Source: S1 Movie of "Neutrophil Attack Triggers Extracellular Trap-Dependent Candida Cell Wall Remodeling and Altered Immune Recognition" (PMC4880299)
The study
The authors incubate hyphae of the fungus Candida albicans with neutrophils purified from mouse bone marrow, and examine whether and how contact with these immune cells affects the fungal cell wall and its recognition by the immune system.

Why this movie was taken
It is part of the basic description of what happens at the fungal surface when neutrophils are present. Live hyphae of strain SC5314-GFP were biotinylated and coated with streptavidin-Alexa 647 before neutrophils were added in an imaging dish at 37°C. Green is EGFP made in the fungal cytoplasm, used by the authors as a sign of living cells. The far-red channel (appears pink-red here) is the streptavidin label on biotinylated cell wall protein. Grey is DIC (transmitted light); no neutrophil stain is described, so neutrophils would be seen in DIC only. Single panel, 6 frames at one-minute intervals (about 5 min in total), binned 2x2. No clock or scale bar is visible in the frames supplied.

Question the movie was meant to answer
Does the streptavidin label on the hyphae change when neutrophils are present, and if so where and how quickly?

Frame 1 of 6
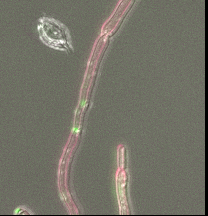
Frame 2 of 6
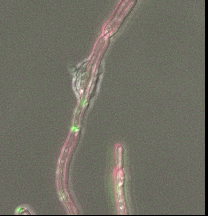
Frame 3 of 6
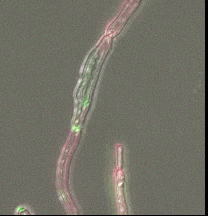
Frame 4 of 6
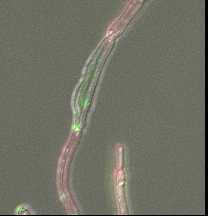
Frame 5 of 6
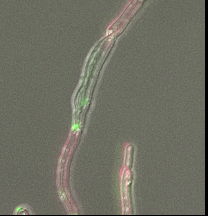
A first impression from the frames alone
Wall label is lost within one to two minutes of contact, probably too fast for a slowly formed extracellular trap. Seen: the wall is continuously labelled before contact. At the first contact frame the approach-side wall is already weaker while the opposite wall is nearly unchanged. One frame later almost no label remains under the middle of the cell, and wall outside keeps its label. Established: classical trap release usually takes much longer than this, whereas degranulation and the oxidative burst can start within seconds to minutes. Inference: the agent was probably preformed or made very quickly and held in the contact (granule protease, oxidant, or very rapid DNA/granule release). Protein removal and dye destruction cannot be told apart here, although the loss of Hwp1-GFP in companion movies makes an effect specific to Alexa 647 less likely.

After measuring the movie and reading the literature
Neutrophil contact strips fungal wall label within minutes
When a mouse neutrophil wraps around a Candida filament, the fluorescent tag on the fungal wall under it almost vanishes within one to two minutes while the rest of the filament keeps its tag, a result the source paper already reports and plots.

What drives the loss cannot be tested in these movies: there is no DNA dye, oxidant probe, inhibitor or early re-stain. The loss itself is sound and already published.

A neutrophil meets a labelled Candida hypha and the wall label beneath it disappears. In the far-red copy of this recording (1 of 1 attack), label under the middle of the cell goes from 100% to 88% at first contact, 7% one frame later and background thereafter; two unattacked stretches fade about 5% per frame. The clear zone matches the cell outline and lengthens with it. At first contact one stretch is clearly one-sided (approach wall 60%, opposite 93%), but the adjoining stretch fell equally on both sides, so the asymmetry is local and a single event.

It repeats in 2 of 2 other independent recordings. On a UV-killed hypha, label at the attack falls to 33%, 13% and 5% of its pre-attack value in successive frames, while a distal stretch dims about 20-30% by bleaching and drift; one brief touch left no mark. In the third recording, Hwp1-GFP in the attacked shaft falls to about 31% in two frames and 15% in four.

The paper plots the loss in 13 live cells (Fig 1D) and 27 UV-killed sites (Fig 5C). Neutrophils without active elastase, cathepsin G and proteinase 3 strip label normally, which counts against the usual granule proteases. Without NADPH oxidase, stripped sites fall from about 95% to 48% at 30 min, favouring oxidants while leaving a second route. Re-staining and anti-HRP indicate protein loss, at end point only.

The interpretation is therefore partly supported. A fast agent held in the contact fits, with oxidants the leading candidate: neutrophil-like cells oxidise engulfed bacteria within seconds, and macrophages on hyphae keep oxidase products in an open cup. 'Too fast for a trap' is plausible but untested: DNase and MPO inhibition were scored on late chitin and glucan changes, and S5 is sampled every ten minutes. The authors infer traps within thirty minutes, which does not place them at one minute.

Dye versus protein is unresolved. Pooled data show Hwp1-GFP at about 60% and streptavidin at about 11% two minutes after attachment, hinting at dye destruction; the fast GFP loss in S3 goes the other way, though GFP may itself be bleached. Verdict: real, repeatable, in the source paper; only the timing argument is left as new.

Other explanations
(a) Elastase, cathepsin G or proteinase 3: 0.07; against, DPPI-null neutrophils are normal. Other hydrolases: 0.13; for, the gp91phox-independent half; untested. (b) A trap released in the first 1-2 min: 0.15. For: authors' NET model; extracellular DNA in 1 S5 event by the 10-20 min frames; human cells release DNA to hyphae by 15 min. Against: the S1 cell body stays outlined to frame 6; that early DNA release was ROS-independent whereas label loss is largely oxidase-dependent. DNase and ABAH were scored on chitin and glucan at 2.5 h, not early label loss, so not excluded. (c) Dye destruction rather than protein removal in the first 2 min, overlapping the best explanation: about 0.3. For: pooled Fig 1H, streptavidin about 11% against Hwp1-GFP about 60% at T+2. Against: in S3, bins of the attacked shaft lose Hwp1-GFP much faster than that average (250, 173, 78, 53, 38 in frames 5-9; neighbour 292, 289, 178, 130, 53; base 760 to 684), i.e. to about 31% in two frames (G-R from an overlay, so approximate). GFP can itself be bleached by oxidants, so this does not prove protein removal. S1 Fig shows anti-HRP and re-staining loss, end point only (caption). (d) Photobleaching, focus or shielding: under 0.03.

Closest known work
Nearest: PMC4880299 (source, opened): same movie and loss, plotted with controls; differs in crediting NETs. PMC5839695 (opened, passages): bacteria oxidised within seconds of phagocytosis, NOX2/MPO-dependent; same speed and oxidant dependence, but engulfed bacteria and an internal probe. PMC5897098 (opened, passages): macrophages make open frustrated phagosomes on C. albicans hyphae with oxidase product kept inside; same geometry, different cell, no label loss in what I read. PMC4896927 (opened, passages): human neutrophils release DNA to hyphae by 15 min, ROS-independently then; no wall readout. PMC10746268, PMC6046457, PMC5965455: search abstract only. Left as new: only the timing argument against traps and a one-event wall asymmetry.

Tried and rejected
Photobleaching, saturation, channel mixing, defocus, shielding. Transfer of label into the neutrophil: no rise. Touch alone as sufficient: 1 brief touch in S7 frame 3 leaves 0.82 of frame 1 by frame 5 against 0.80 in an untouched stretch, but n=1 and the touch lasts at most one sampled frame. My first reading that Hwp1-GFP is lost clearly more slowly in S3 was rejected after binning along the shaft; it rests only on the pooled Fig 1H. S5 cannot time traps in the first minute (10-min frames). No paper found testing Alexa 647 loss by neutrophil oxidants on Candida.

